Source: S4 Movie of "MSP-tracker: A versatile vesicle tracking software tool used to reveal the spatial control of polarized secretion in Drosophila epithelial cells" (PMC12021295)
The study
The authors use the RUSH system to hold a tagged cargo in the endoplasmic reticulum (ER) of Drosophila follicle cells, the epithelium around the egg chamber, release it by adding biotin, and follow its secretion. They also built software for tracking vesicles.

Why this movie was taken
It is part of the basic time course for Nidogen, an extracellular matrix protein used as the basolateral cargo. SBP-SNAP-Nidogen, labelled with SNAP-SiR, is magenta. After a title card come four live sections, each with a different marker: GFP-Sec16 (ER exit sites), GFP-GMAP (cis-Golgi), GFP-Golgin245 (trans-Golgi and trans-Golgi network), and Alexa488-wheat germ agglutinin (WGA, used to label the basal membrane). WGA is green; the other markers are probably green too. The basal side of the follicle cells is the outer edge of the egg chamber. One image per minute; the clock gives minutes after biotin and probably restarts in each section. No scale bar is seen in the two frames checked.

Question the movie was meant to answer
Where is Nidogen relative to each marker after biotin is added, and does this change with time?

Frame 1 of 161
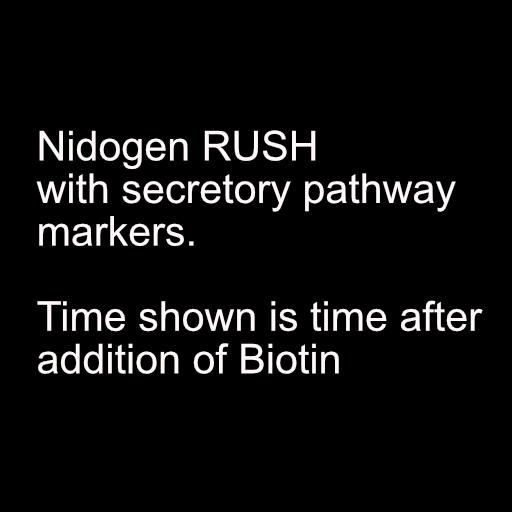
Follicle cells form a one-cell-thick epithelium around the Drosophila germline, with their apical side facing the oocyte and nurse cells and their basal side resting on the basement membrane at the egg chamber's outer edge. Nidogen, a glycoprotein that helps link the laminin and collagen IV networks of that membrane, has to leave the cell basally. It is made in the ER, and secretory cargo is normally packed into COPII carriers at Sec16-marked exit sites, passes from cis-Golgi (GMAP) to trans-Golgi and TGN (Golgin245), and then travels in carriers to the surface. In fly cells the Golgi is known to be scattered as small stacks beside exit sites, so each cell has many parallel routes rather than one central ribbon.

RUSH synchronises this traffic: a streptavidin hook in the ER holds SBP-tagged Nidogen until biotin displaces it, releasing a wave of cargo. If transport is sequential, Nidogen should coincide with Sec16 first, then GMAP, then Golgin245, and finally reach WGA-labelled basal membrane. Close apposition of these compartments may blur the early steps.

No cells are visible yet; the title card only sets the clock to biotin addition, so whether Nidogen starts fully retained in the ER remains to be seen.

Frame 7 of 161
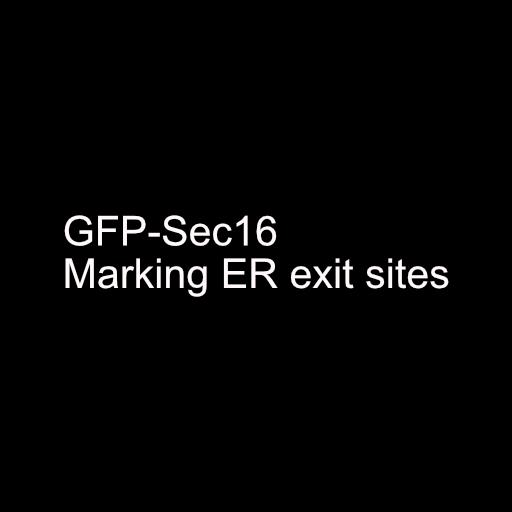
No follicle cells are visible yet, so this interval shows nothing of Nidogen's movement; the card only names GFP-Sec16 as the first marker.

Sec16 is a peripheral scaffold protein on the ER membrane that, in fly and mammalian cells, helps organise COPII coat assembly at exit sites. It stays at these sites while cargo passes through, so it gives a fixed reference for the first step out of the ER. If biotin frees Nidogen, the cargo should shift from a broad ER pattern into spots at or beside Sec16. Because fly Golgi stacks sit so close to exit sites, a Nidogen spot touching Sec16 could be cargo still leaving the ER or cargo already in the cis-Golgi. A spot that overlaps Sec16 and then becomes offset from it would suggest onward transport, which the GMAP section can test.

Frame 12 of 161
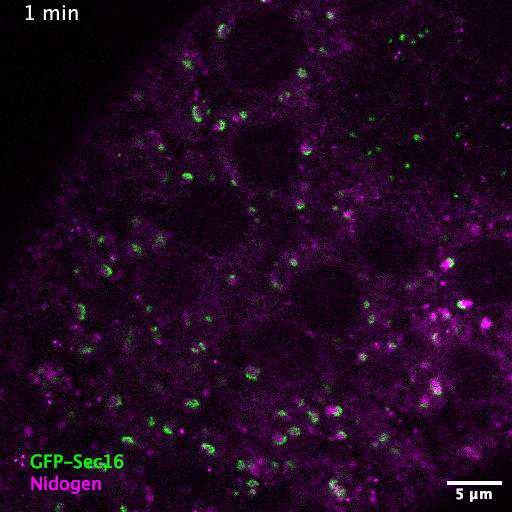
One minute after biotin, the follicle cells still hold much of their Nidogen in the ER: a faint haze fills the cytoplasm and spares the round nuclei. Retention isn't complete, though, because Nidogen already forms spots, many touching Sec16 and some away from it. The spots at Sec16 may be the first cargo freed from the hook and gathering at exit sites; Nidogen that escaped before biotin could look the same. Spots without Sec16 could be escaped cargo in carriers or endolysosomes. With no pre-biotin frame, these can't be separated.

Sec16 forms scattered cups and arcs, several partly wrapping Nidogen. This fits exit sites curving around a cargo-receiving compartment, possibly ERGIC or cis-Golgi. One group of cells has much brighter Nidogen spots, probably from higher expression that exceeds the hook's capacity, or from earlier release.

The basal edge shows no distinct Nidogen line, so there is no clear sign of delivery there yet.

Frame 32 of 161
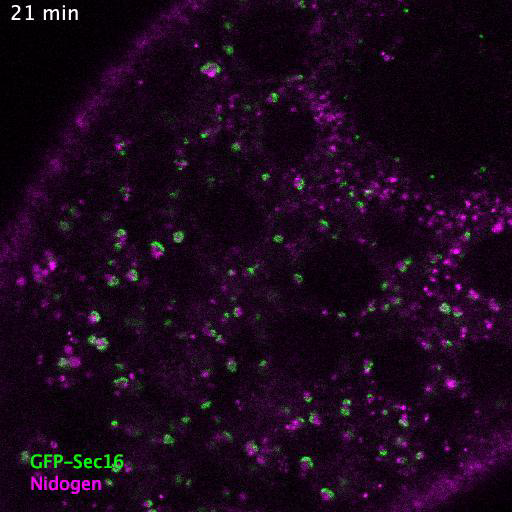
The follicle cells load their exit sites with Nidogen, begin unloading them and start basal delivery within about 20 minutes. Cargo at Sec16 stays nearly level until about 8 minutes, rises by nearly half to a peak at 11 to 15 minutes, then falls back to its starting level by about 20. That wave is expected if biotin frees hooked cargo and COPII carriers concentrate it; the cargo already there at the start could still include leakage. Near the peak more cores sit to one side of Sec16, fitting onward movement into adjoining Golgi membranes. The cytoplasmic haze barely changes at first and has dimmed by only about a quarter at 20 minutes, partly perhaps through bleaching, so the ER is drawn down rather than emptied.

Nidogen lines the basal edge faintly by about 11 to 14 minutes and clearly by 18 to 21, also along the opposite outer edge. This is probably secreted protein joining the basement membrane, though carriers docked just inside could contribute.

Sec16 persists as cups while the brightest cells lose their large Nidogen cores and show many small, Sec16-free spots, probably post-Golgi carriers. Many of these gather on the germline-facing side, away from the basal edge. They could be carriers that will travel basally, missorted cargo or endolysosomes; Sec16 can't distinguish these.

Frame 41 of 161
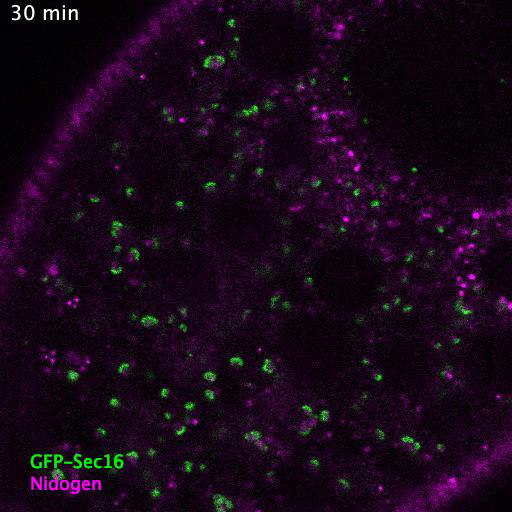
The exit sites go on clearing the released wave: between 21 and 30 minutes the Sec16 cups persist while the Nidogen at them falls by a further quarter, to about half of its peak. The emptying is gradual and uneven, and about half of the Sec16 sites still hold weak cargo in or beside them at 30 minutes. Sec16 stays in place as cargo passes through, as expected of a scaffold, and the ER, which keeps some haze, no longer supplies enough Nidogen to refill the sites.

Meanwhile the basal edge becomes a brighter, more continuous Nidogen band. Bleaching could dim the cores but not strengthen this band, so the cargo has probably moved on, consistent with secretion into the basement membrane.

Sec16-free spots also thin out through the cytoplasm but persist longest on the germline-facing side, where some form rows and, by 30 minutes, a few short streaks. The streaks could be tubular carriers or vesicles moving during the scan. No continuous Nidogen line forms on that side, so there is no clear sign of apical secretion. The lingering spots could be late carriers or endolysosomes.

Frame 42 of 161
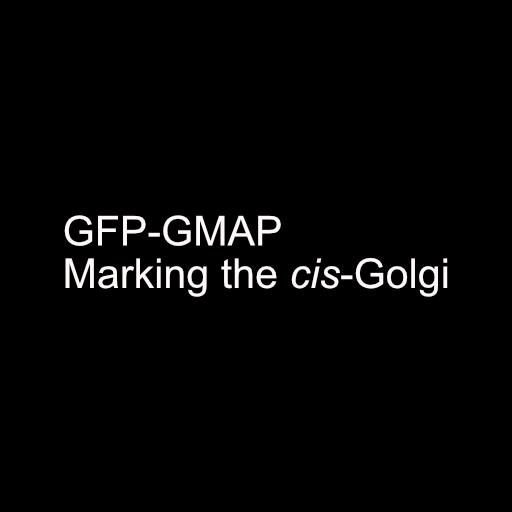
No cells are visible on this card, so it shows no new step in Nidogen's transport; it moves the reference point from exit sites to the cis-Golgi, probably in another egg chamber with the clock restarted.

GMAP is a golgin, a long coiled-coil protein anchored to cis-Golgi membrane. Work on its mammalian relative, GMAP-210, shows that it captures small incoming vesicles, so GMAP should mark where cargo enters the Golgi.

The Sec16 section left open which compartment its cups enclose. If the Nidogen cores lie in the cis-Golgi, they should overlap GMAP as the ER empties; if they lie in an ERGIC-like compartment, they should sit beside it. The germline-facing spots should lack GMAP if they are post-Golgi carriers or endolysosomes, though GMAP alone can't separate those two.

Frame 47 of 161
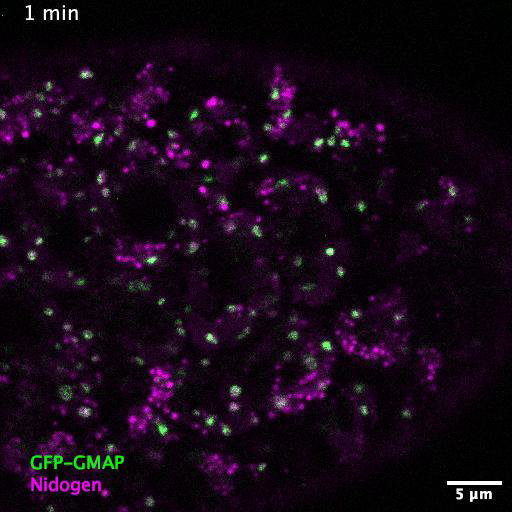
At one minute after biotin, the follicle cells of this new sample already have some Nidogen in the cis-Golgi. Many GMAP spots overlap Nidogen, while others hold little or none. Either the first freed cargo entered within a minute or, more probably for much of it, Nidogen had leaked past the hook beforehand; there is no pre-biotin frame to decide.

GMAP marks many separate spots per cell, showing the dispersed Golgi directly. Their overlap with Nidogen makes cis-Golgi a plausible home for some cargo inside the Sec16 cups, though the two markers aren't imaged together.

Most of the brightest Nidogen spots lack GMAP, and in several cells they crowd into beaded clusters or rows, some beside dark nuclei. These could be post-Golgi carriers, endolysosomes or dense ER pockets. Faint cytoplasmic Nidogen is probably the remaining ER pool. The basal rim has only a weak, broad glow, with no sharp line of delivered cargo.

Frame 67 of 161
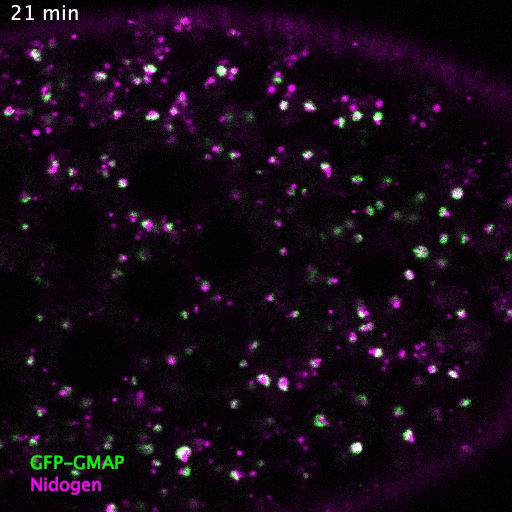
The follicle cells move Nidogen out of the ER and through the cis-Golgi over these 20 minutes, while the first cargo reaches the basal side. Nidogen at GMAP rises by about a third in the first 5 minutes, levels off, then climbs to roughly double its starting level at 13 to 17 minutes, when nearly every GMAP unit carries cargo. By 21 minutes it has fallen by about a fifth from that peak, so the cis-Golgi has begun to pass on more than it receives. The cytoplasmic haze holds until about 10 minutes and then fades by nearly half, as expected if the ER feeds this wave. This strengthens the case that some cargo inside the Sec16 cups was in cis-Golgi.

The beaded, GMAP-free clusters thin from the first minutes and are mostly gone by about 15 to 18. Their loss just before and during the cis-Golgi peak favours dense ER pockets or pre-Golgi cargo over long-lived endolysosomes, though departing carriers or tissue drift could contribute.

In many units Nidogen now sits somewhat to one side of GMAP. The cargo may have moved into later cisternae, which Golgin245 can test; Golgi movement between channels could mimic some offset. The basal band emerges by 11 to 14 minutes and then strengthens, matching the Sec16 sample's timing. Its breadth probably reflects an oblique cut through the curved basal surface.

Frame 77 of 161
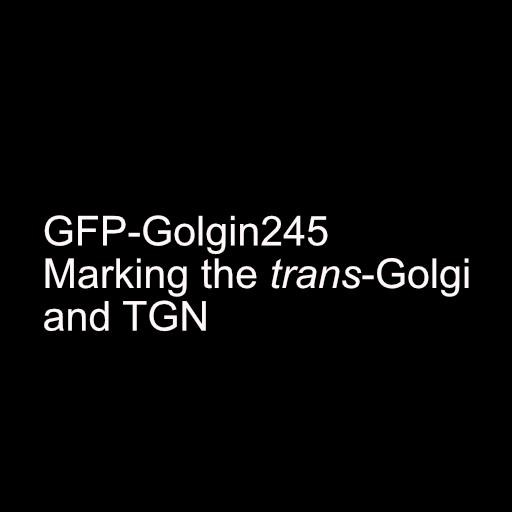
The Golgi units keep passing on more Nidogen than they receive: between 21 and 29 minutes GMAP persists at steady brightness while the Nidogen at it falls by about a third, to roughly half of its earlier peak. The decline is gradual and uneven, and most units still hold a weaker core within or beside GMAP at 29 minutes. GMAP-free spots also thin out, though groups remain in the cytoplasm near one stretch of basal edge, probably as late carriers or endolysosomes. The basal band persists as this internal cargo falls, consistent with continued secretion; bleaching could add to the dimming.

The card now moves the reference to Golgin245, a golgin that the small GTPase Arl1 is known to recruit to trans-Golgi membranes through its GRIP domain. If the cargo beside GMAP had reached later cisternae, Nidogen should overlap Golgin245 as the ER empties, and perhaps stay there longer than at GMAP. Spots lacking Golgin245 too would be better candidates for post-Golgi carriers, though endolysosomes would remain possible.

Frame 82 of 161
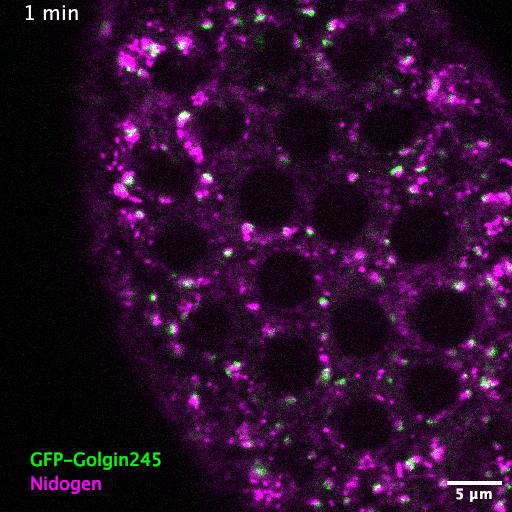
The follicle cells in this new sample already have Nidogen at or touching many trans-Golgi/TGN units one minute after biotin, while a cytoplasmic haze that spares the nuclei probably marks the pool still in the ER. Crossing the ER and a whole Golgi stack normally takes several minutes, so truly trans-Golgi cargo would most likely have slipped past the hook earlier. That favours leakage for some of the early GMAP overlap too. However, fly Golgi stacks are so compact that cargo at exit sites or in cis cisternae could blur into Golgin245.

Golgin245 often caps one side of a larger Nidogen mass, and a few of its spots hold little cargo. Much Nidogen therefore probably lies in neighbouring compartments. Beaded clusters without Golgin245 also sit beside nuclei and near the outer edge; as in the GMAP sample, they could be dense ER or pre-Golgi cargo, carriers or endolysosomes. The basal edge has only a weak, diffuse glow, so there is no clear delivered band yet.

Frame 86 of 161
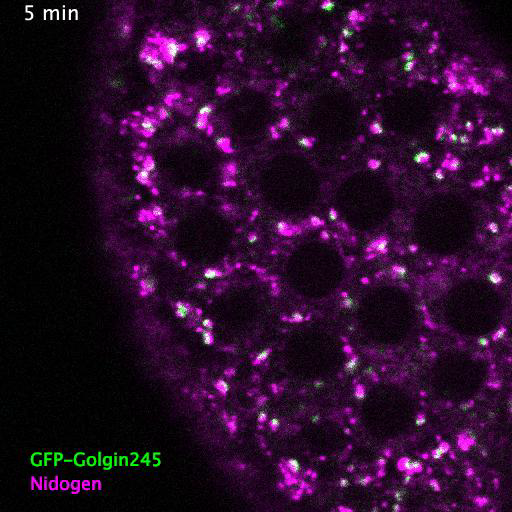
The follicle cells are starting to gather released Nidogen into Golgi-associated spots. Between 1 and 5 minutes the Nidogen at Golgin245 units rises modestly, by about an eighth, while the cytoplasmic haze is almost unchanged. The ER pool is therefore still large, and the first cargo collected by COPII carriers is a small part of it. The share of Golgin245 units with little cargo hardly changes. One unit between nuclei goes from faint to cargo-rich by about 3 minutes, then has Nidogen extending from one side, though a shift in focus could contribute.

Much of the new cargo still sits beside Golgin245 rather than within it. It is probably at exit sites or in earlier cisternae, with some perhaps already reaching the trans side. The beaded row between two nuclei separates into compact clumps, only some with Golgin245, which fits pre-Golgi cargo condensing into discrete units, though drift of the sample prevents certainty.

The basal edge keeps only its diffuse glow, so accumulation inside the cells precedes any clear delivery.

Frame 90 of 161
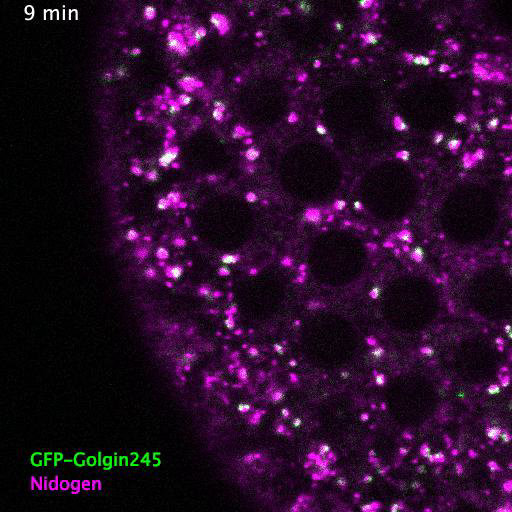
Nidogen now appears to be reaching the trans-Golgi/TGN in more of the follicle cells' Golgi units. Between 5 and 9 minutes the Nidogen at Golgin245 rises by about a fifth, and slightly fewer units stand out as nearly empty. In a pair of units beside one nucleus, the member with little cargo at 6 minutes carries clear Nidogen by 9. This gradual, unit-by-unit filling fits cargo advancing through separate small stacks, at about the time Nidogen was filling GMAP units in the other sample. Compact stacks and slight focus drift still prevent a sharp cis-to-trans timing.

The bead chain curving around one nucleus breaks up over the same minutes, leaving a few rounder spots, while the cytoplasmic haze begins to thin. That favours pre-Golgi cargo being gathered into Golgi units. Many small spots lacking Golgin245 appear near the basal side by 8 to 9 minutes; some could be early post-Golgi carriers, but tissue drift may have brought them into view. The basal edge still lacks a distinct Nidogen band.

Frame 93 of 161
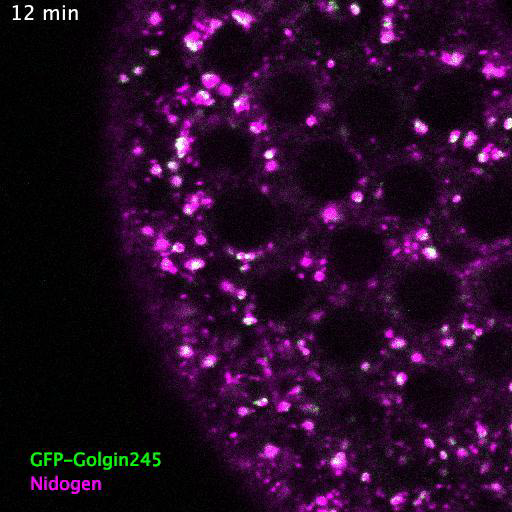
The follicle cells now hold most of their visible Nidogen in discrete Golgi units, and some of these may be starting to send it onward. Between 9 and 12 minutes the cytoplasmic haze thins a little more while many Golgin245 units stay cargo-rich, so the trans-Golgi is still being supplied about as fast as it empties.

Overlap remains partial. Beside one nucleus, a single unit with faint cargo next to it becomes two neighbouring spots, one rich in Golgin245 and one mostly Nidogen. Below another nucleus, a compact Golgin245 unit stretches into a short row with Nidogen beads reaching past its ends. These could be carriers or tubules forming at the TGN, but earlier cisternae or neighbouring stacks turning into view would look similar.

Near the basal side, a few Golgin245-free spots appear as short streaks by 12 minutes, probably tubular or moving carriers. The basal edge still has only its diffuse glow, so clear delivery has not yet begun here.

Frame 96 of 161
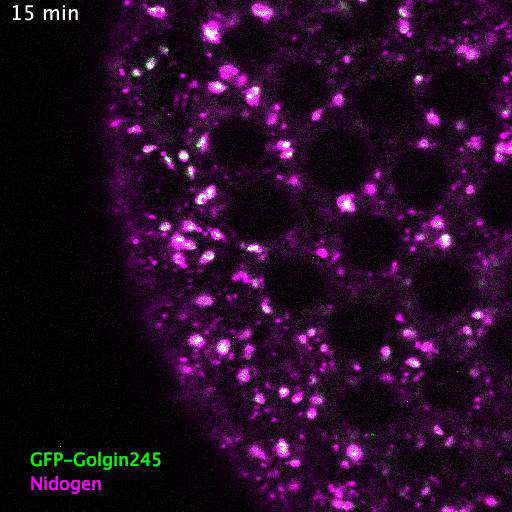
Nidogen is reaching the trans-Golgi/TGN in still more units, while the follicle cells show little net emptying of their Golgi. Beside one nucleus, a Golgin245-rich spot and its mostly Nidogen neighbour draw together over 12 to 15 minutes, and both end up with overlap. Between three nuclei, a large Nidogen mass with almost no Golgin245 gains a clear Golgin245 core from 14 minutes. Cargo advancing to the trans side would explain this, but so would a stack turning or shifting in focus, since the marker itself seems to appear there.

The short row below another nucleus fades and then returns as a compact unit, so its earlier beads are weak evidence for carriers forming at the TGN. A few Golgin245 units near the basal side hold little Nidogen, showing that cells or stacks differ in cargo load.

Small Golgin245-free spots remain near the basal side, some very close to the edge, probably carriers. The edge still has only a diffuse glow, without the distinct band seen by about 14 minutes in the earlier samples.

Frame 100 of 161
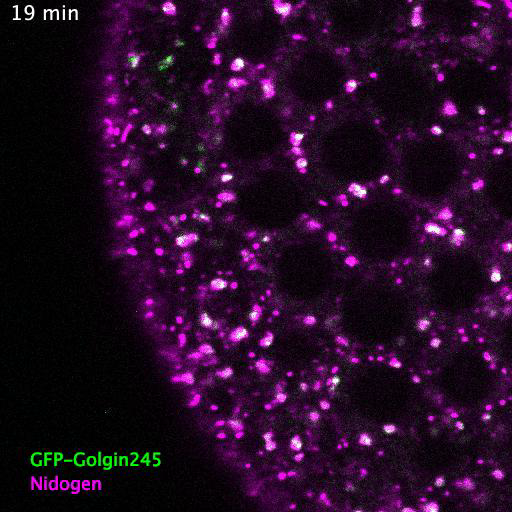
The follicle cells now appear to be sending Nidogen beyond the trans-Golgi toward the basal side. Between 17 and 19 minutes compact spots without Golgin245 become about a third denser within 5 µm or so of the basal edge, while their density deeper in the tissue stays level. One stack turning into focus can't explain this, though the tissue is drifting. They are probably post-Golgi carriers. Some are short rods or streaks, including a long one pointing at the edge at 18 minutes. This fits tubular carriers or vesicles moving during the scan, probably along microtubules, which in follicle cells are known to have many plus ends basally. One-minute sampling can't follow individual carriers.

Export is only beginning and is uneven. Golgin245 units as a whole keep their Nidogen, but several near the basal edge in one region hold less by 19 minutes, and a crowded group nearby breaks into smaller units and spots; focus drift may contribute.

The basal glow strengthens modestly along part of the edge, with carriers within it, suggesting that delivery is starting, though no sharp, continuous band has formed.

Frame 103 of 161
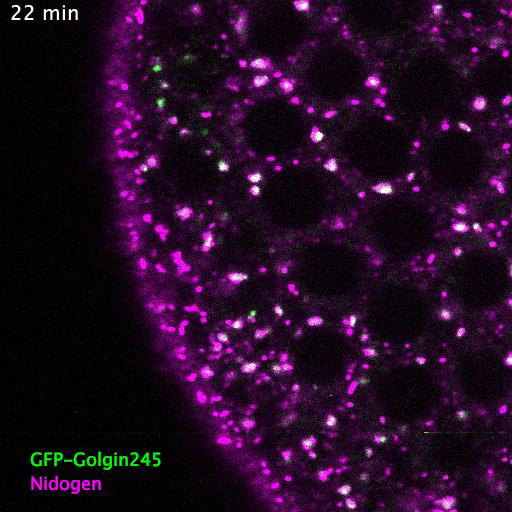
The follicle cells are now moving Nidogen carriers into the basal cortex faster than these clear. Between 19 and 22 minutes, Golgin245-free spots and short rods become denser just inside the basal edge, and along its upper stretch they crowd into a band whose diffuse glow also strengthens. That glow is probably Nidogen reaching the basement membrane, while the distinct spots are probably carriers still waiting to fuse; WGA can test this. The curved rod near the edge at 20 minutes has no clear counterpart a minute later, as expected of mobile or tubular carriers.

The trans-Golgi/TGN is still loaded, so export and supply overlap. Most Golgin245 units keep Nidogen, and in a pair beside one nucleus the mostly Nidogen member gains clear Golgin245 overlap by 21 minutes. This fits cargo reaching the trans side, though a turning stack could look the same. A few units near the basal edge remain cargo-poor, but they were so earlier, so they may reflect low expression rather than emptying.

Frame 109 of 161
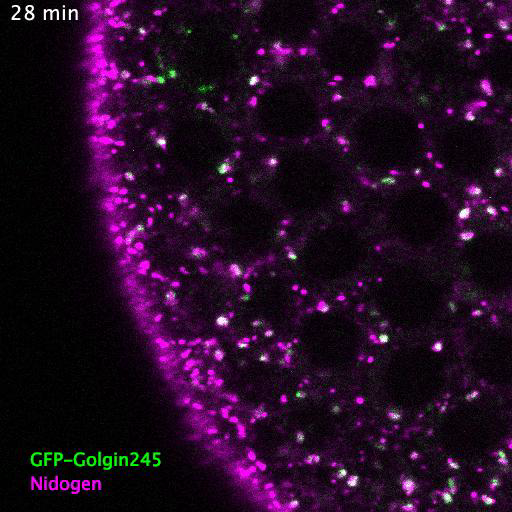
The follicle cells pile up Nidogen carriers at their basal side while the trans-Golgi/TGN starts to empty. Between 22 and 28 minutes Golgin245-free spots and short rods become nearly twice as dense within about 5 µm of the basal edge and thin out between the nuclei farther in, while the diffuse edge glow becomes a brighter, nearly continuous band. Bleaching could dim the Golgi but not build this band or add spots, so Nidogen is probably being both secreted and delivered in new carriers. In other work, Rab10 marks a tubular compartment holding basement-membrane proteins just above the basal surface of these cells (PMC10939200), so some rods may be that compartment.

Nidogen at Golgin245 falls by nearly a fifth, mostly after 24 minutes. Many Golgi units lose their large cargo masses and keep smaller cores beside or within Golgin245, and a few farther inside now show more marker than cargo. The haze also thins, so export probably outpaces resupply. The loss is uneven: one unit beside a nucleus near the edge alternates between cargo-poor and cargo-rich, more likely from stack rotation or focus than real refilling.

The band matures later here than in the Sec16 and GMAP samples, perhaps through differences between egg chambers. The cargo-poor units near the edge stay poor, supporting low Nidogen expression there.

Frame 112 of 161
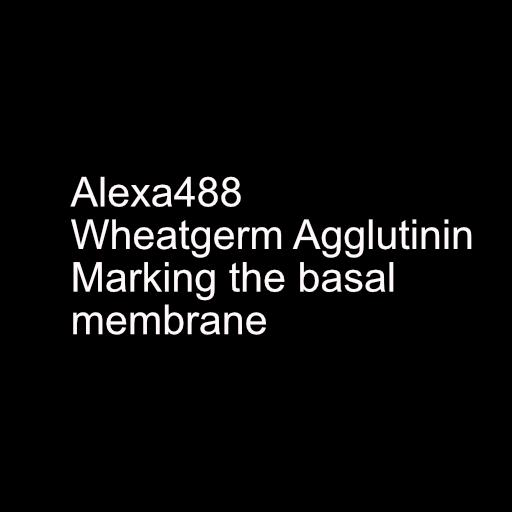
The follicle cells are still exporting Nidogen at 30 minutes. Most Golgin245 units keep a core, while Golgin245-free spots and rods stay crowded inside a persistent basal band. A dense group of these spots near the edge at 28 minutes is much sparser a minute later. That may be carriers fusing or dispersing, but the tissue drifts in the same interval, so it isn't firm evidence of fusion. By 30 minutes Golgin245 units have lost about a quarter of their peak Nidogen, whereas Sec16 sites and GMAP units had lost about half by then, so Nidogen probably leaves the trans side last, though this sample also ran later overall. The marker-rich, cargo-poor units near the edge remain so.

The card now moves the reference to the basal surface. WGA is a lectin that binds N-acetylglucosamine and sialic acid on glycoproteins; added to living tissue, it mainly labels the cell surface and matrix until some is endocytosed. Secreted Nidogen should coincide with the WGA line, and waiting carriers should lie just inside it. Light microscopy probably can't separate plasma membrane from the adjoining basement membrane.

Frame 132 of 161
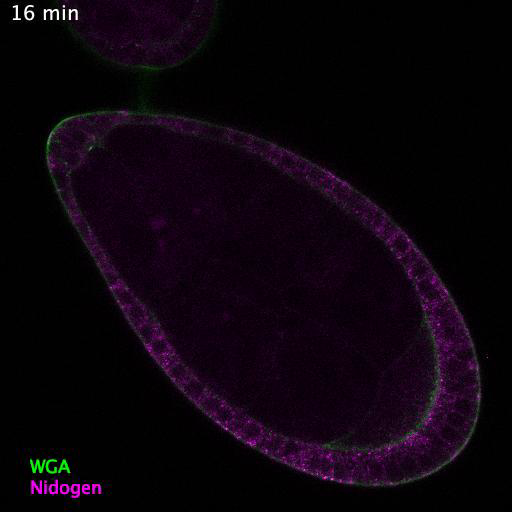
The follicle cells carry a synchronised wave of Nidogen through nearly the whole epithelium, and the cells around the posterior pole deliver it basally first. At 3 minutes Nidogen is mostly an ER-like haze around dark nuclei, with few spots. Bright spots fill the cells by 6 minutes and remain prominent at 9, probably as exit sites and adjacent Golgi stacks concentrate the freed cargo. Retention looks tighter than in the two Golgi samples, even allowing for the lower magnification here, so most of these spots can be attributed to release.

By 13 to 16 minutes the large spots give way to smaller, dimmer ones, as expected if the Golgi exports cargo in carriers. Over the same period Nidogen on the outer WGA line at the posterior brightens by about half and becomes nearly continuous, while along the flanks it is still patchy. Bleaching dims both labels and can't produce this gain, so secretion or docking at the basal surface has begun.

Many spots lie near the oocyte-facing surface, but in the tall posterior cells Nidogen was already richer on that side in the initial haze, so this needn't mean apical transport. WGA also marks the follicle cell–oocyte boundary, so WGA overlap indicates basal delivery only at the outer edge.

